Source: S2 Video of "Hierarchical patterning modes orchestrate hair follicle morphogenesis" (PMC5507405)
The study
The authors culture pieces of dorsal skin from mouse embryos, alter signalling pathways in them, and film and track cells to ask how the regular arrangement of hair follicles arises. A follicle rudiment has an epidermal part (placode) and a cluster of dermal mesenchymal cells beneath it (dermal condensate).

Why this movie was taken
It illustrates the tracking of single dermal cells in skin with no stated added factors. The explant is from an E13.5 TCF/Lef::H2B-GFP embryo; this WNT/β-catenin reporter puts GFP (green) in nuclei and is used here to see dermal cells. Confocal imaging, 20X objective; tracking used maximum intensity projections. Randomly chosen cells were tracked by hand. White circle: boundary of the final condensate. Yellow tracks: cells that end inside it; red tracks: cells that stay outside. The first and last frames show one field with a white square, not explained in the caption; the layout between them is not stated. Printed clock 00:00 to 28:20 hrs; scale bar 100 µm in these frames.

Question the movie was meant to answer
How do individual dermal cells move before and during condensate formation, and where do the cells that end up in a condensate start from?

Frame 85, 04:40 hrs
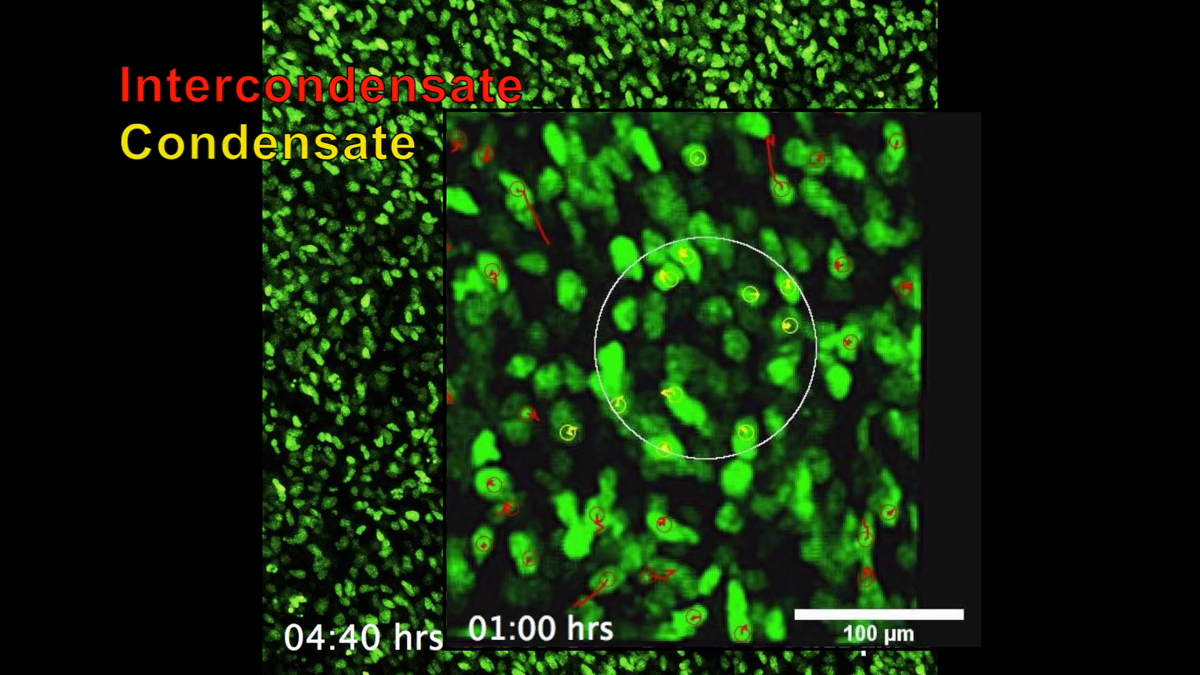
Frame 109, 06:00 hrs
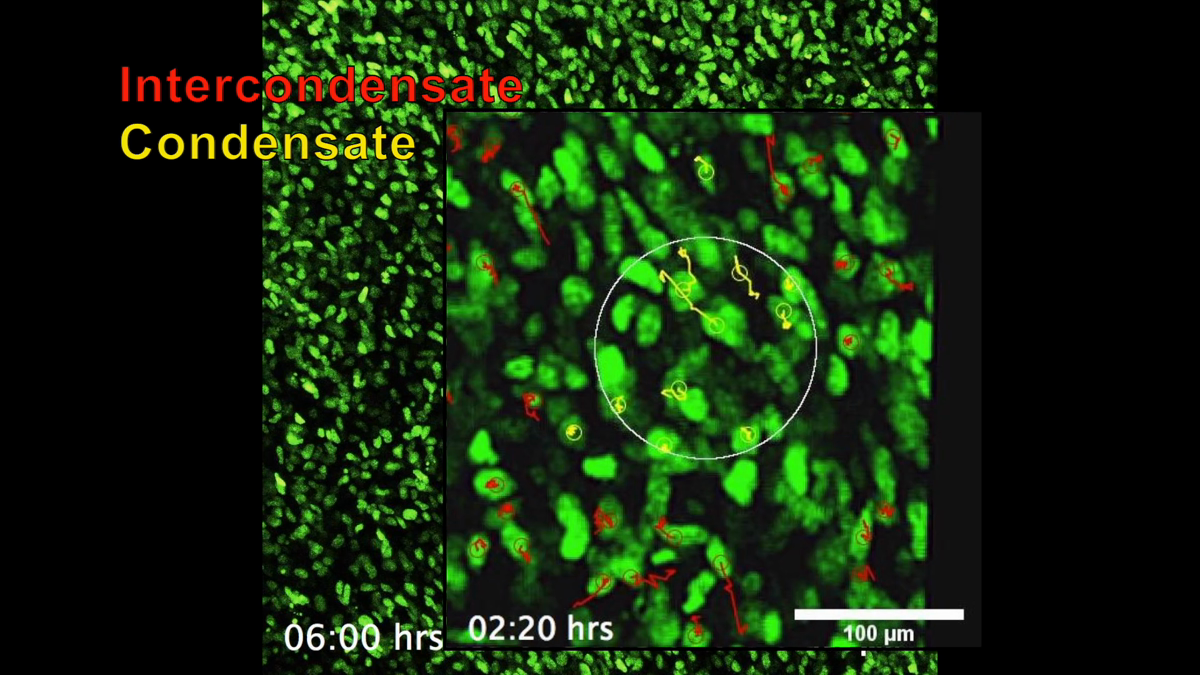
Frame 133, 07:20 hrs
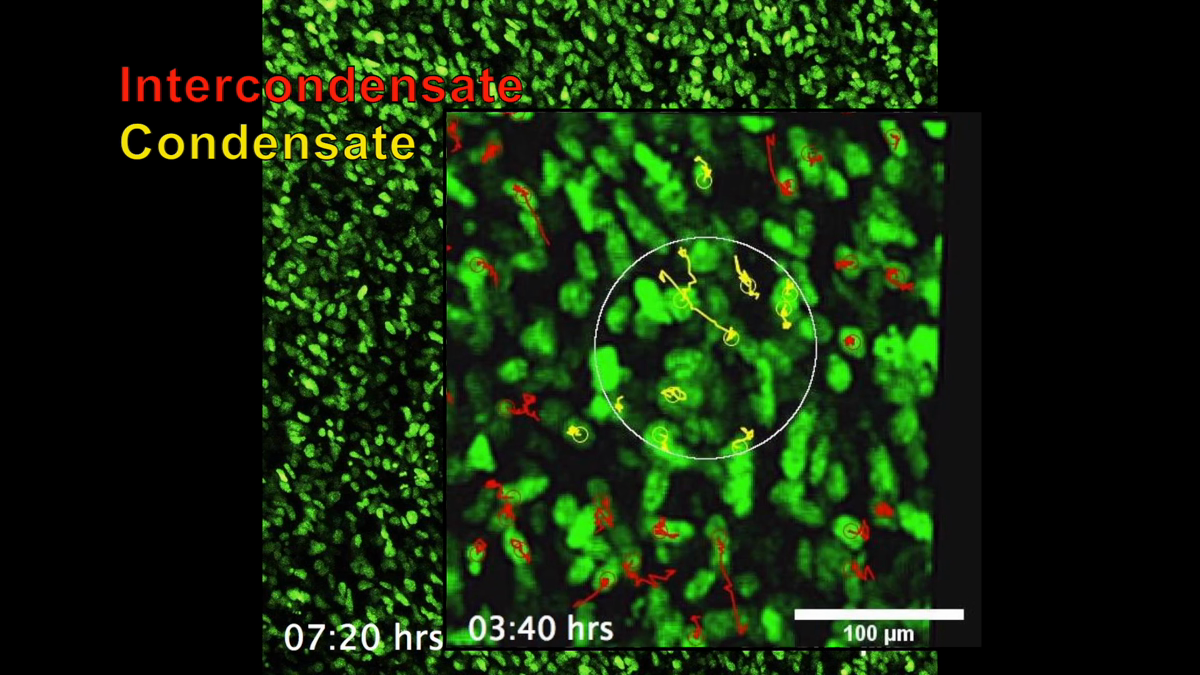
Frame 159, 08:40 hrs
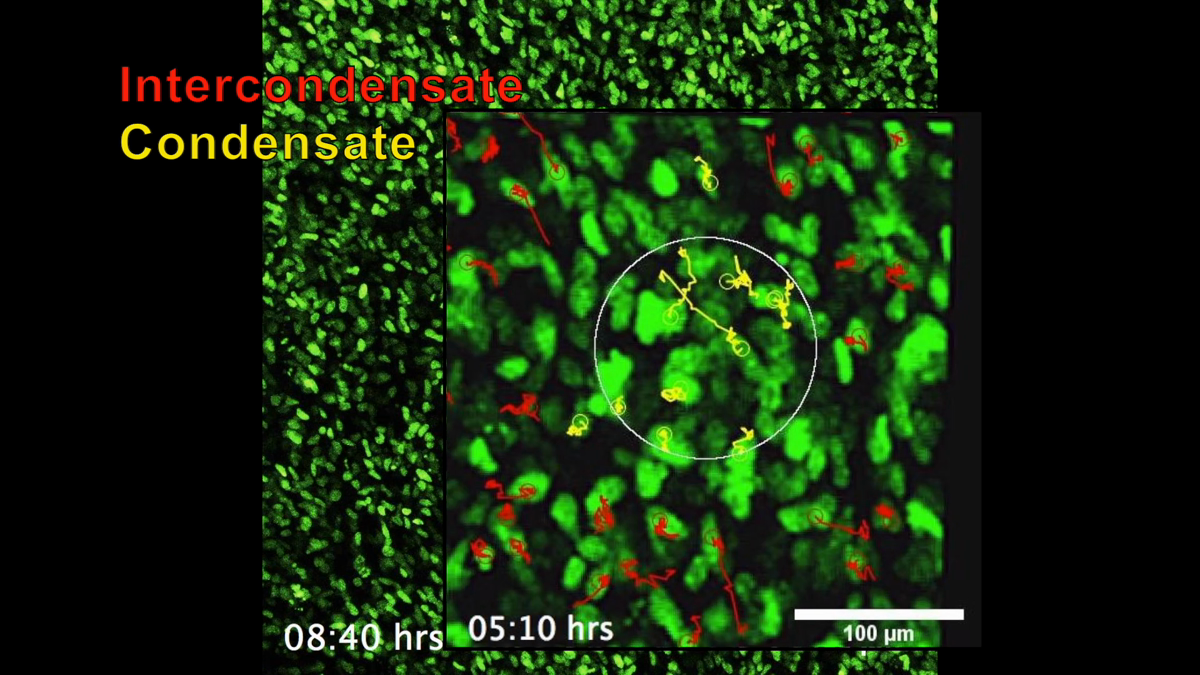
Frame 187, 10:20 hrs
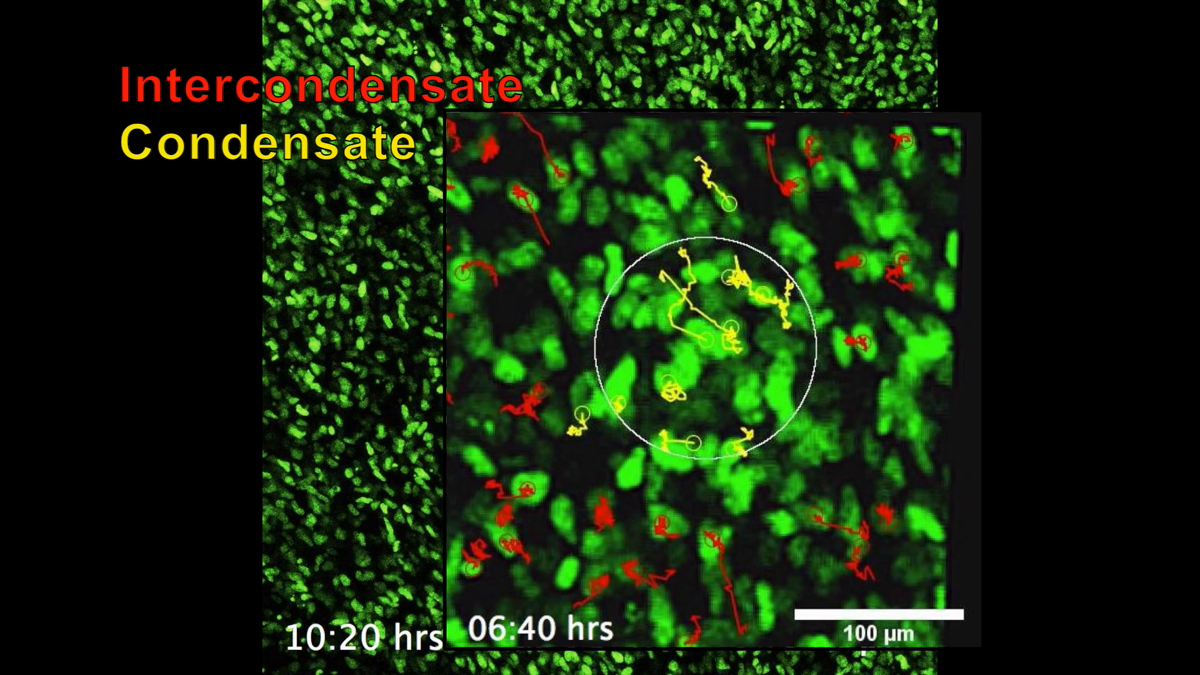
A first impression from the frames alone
Non-members start closer to the condensate than the recruits but never join. The two outside recruits start about 50 and 55 µm from the centre. Scaling from the roughly 66 µm circle, I estimate that two tracked intercondensate cells on the right start at about 43 and 47 µm. One jitters almost in place about 10 µm outside the boundary for the whole tracked period, and the other drifts away. In this sample, starting distance therefore does not decide recruitment. The capture field could be lopsided, since both recruits come from the upper and lower-left sides. Alternatively, some dermal cells may not respond to the attractant, may be held by matrix, or may lie at another depth. The notes stress that non-members are motile, but this one is nearly stationary, which is a different way of not joining.

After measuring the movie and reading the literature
Near cells can miss a condensate; side may matter
Around one forming hair follicle, 5 of 23 tracked skin cells that never joined began as near as or nearer than the farthest cell that did, which fits the source paper's graded chance of joining, though in this one movie cells also moved in from above and below but not from the sides.

The check I had omitted, inflow by side in this movie, came out against my first reading, and joining by depth or by angle in pooled condensates cannot be tested here.

The reader saw two tracked cells right of the final condensate that began nearer its centre than two recruits yet never joined. This is partly right. On the wide-view scale (the inset bar disagrees twofold), they start at 41.8 and 46.3 µm and the recruits at 46.3 and 55.8 µm: one is nearer than both, the other ties. In all, 5 of 23 non-joiners start nearer than the farthest recruit. The nearly still cell is real, ending 4.9 µm from its start after about 23 h, with identity clear to about frame 360.

'Distance does not decide' is too strong. Joining is 9 of 9 below 40 µm, 2 of 8 at 40-60 and 0 of 17 beyond. But most joiners start inside the circle; among the 25 outside starters distance is only borderline (AUC 0.86, p = 0.057). A graded curve fitted to these same tracks gives five or more out-of-order cells in 20% of simulations, a consistency check rather than proof. The source paper's Fig 2B plots the same graded relationship for 240 cells, with mixed outcomes at middle distances.

The reader's lopsided field deserves more credit than I first gave. Automatic 4 h tracks 33-60 µm from the centre move inward at top (3.16 +/- 0.70 µm, n = 48 segments) and bottom (3.69 +/- 0.78, n = 40), but not at right (0.06 +/- 0.48, n = 41) or left (0.06 +/- 0.36, n = 52). None of 207 overlapping control centres matched the difference, but a block test gives p = 0.059. The shape is two-sided rather than 'upper and lower-left': the lower-left recruit came from a quiet sector, and non-joiners at 53.0 and 53.9 µm lie on active sides. Weak vertical movement farther out leaves tissue strain possible. In S1, 3 of 4 condensates show uneven inflow, without a shared axis and with drift a concern. A neighbour of the still cell reached the circle, by eye.

Quiet cells near condensates are ordinary: a quarter of S1 segments at 40-60 µm move under 5 µm in 6 h, and PMC10553821 reports long low motility. I saw no division in the still cell, nor before the top recruit's run.

Seen: positions, movement, inflow by side in one condensate. Untested: depth, responsiveness, cell cycle, and any cause of the uneven inflow.

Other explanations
(1) Uneven capture by side: about 25%. For: top and bottom inflow 3.2-3.7 µm per 4 h, right and left 0.06; it holds in both non-overlapping sets and all three time thirds, weakest in the last; the true centre's vertical-minus-horizontal difference (3.34 µm) exceeds all of 207 overlapping control centres (maximum 3.14). Both right-hand non-members lie in or near the quiet side, and the top recruit in an active one. Against: block test p = 0.059 (6 blocks); the pattern is two-sided, not the 'upper and lower-left' pattern suggested, and the lower-left recruit (-149 degrees) came from a quiet sector (0.21 µm, n=26 segments); non-joiners at 53.0 and 53.9 µm lie on active sides (-105 and 69 degrees); some vertical movement extends to 75-95 µm (0.93 +/- 0.34), so tissue-wide strain may contribute; S1 shows no shared axis. An untracked neighbour of the still cell reached or straddled the circle by about frame 355, followed by eye.

(2) Depth: about 35% as a contributor; untestable in projections.

(3) Cell cycle: about 25% as a contributor. Non-dividing cells move little (PMC10553821). No division of the still cell seen in sampled frames 81-357, but none before the top recruit's run either.

(4) Anchored or unresponsive cell: about 8%; n = 1, no direct test.

(5) Tracking error: the drawn ring is reliable to about frame 360. My automatic tracker lost this cell at frame 109 and its neighbour at 139, so it cannot confirm either by itself.

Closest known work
Nearest: PMC5507405 (source, opened), Fig 2B: graded joining with distance in the same assay. Same: near cells can fail to join. Differs: pooled, no side or still-cell analysis.

PMC10553821 (passages opened; figures not seen): entry against initial position for dividing and non-dividing cells; 3 h of migration after division, then 'a long period of low motility'; 14.3% of non-dividing and 19.4% of dividing cells enter; migration of newborn cells aligns with tissue tension. Differs: split by division; in the passages read, entry is not split by side of the condensate.

PMC6107334 (passages opened): condensate-forming cells over 30 µm away move inward (median escape angle 22 degrees). Differs: SOX2-GFP classes.

Left as new: at most, unequal inflow by axis around one condensate, unproven.

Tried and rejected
Full-length automatic tracking in S1: 60 of 1,621 nuclei survived. Automatic ring detection: weak contrast on red rings, so starts and ends were read by eye. Ranking red tracks by extent: tracks merge and fragment, so the still cell is not claimed to be the stillest. S1 inflow by quadrant: opposite signs in opposite quadrants suggest drift, so a two-fold fit after drift removal was used instead. My first conclusion, that a lopsided field had little support, was withdrawn after checks. Division as the trigger for recruits: not seen.

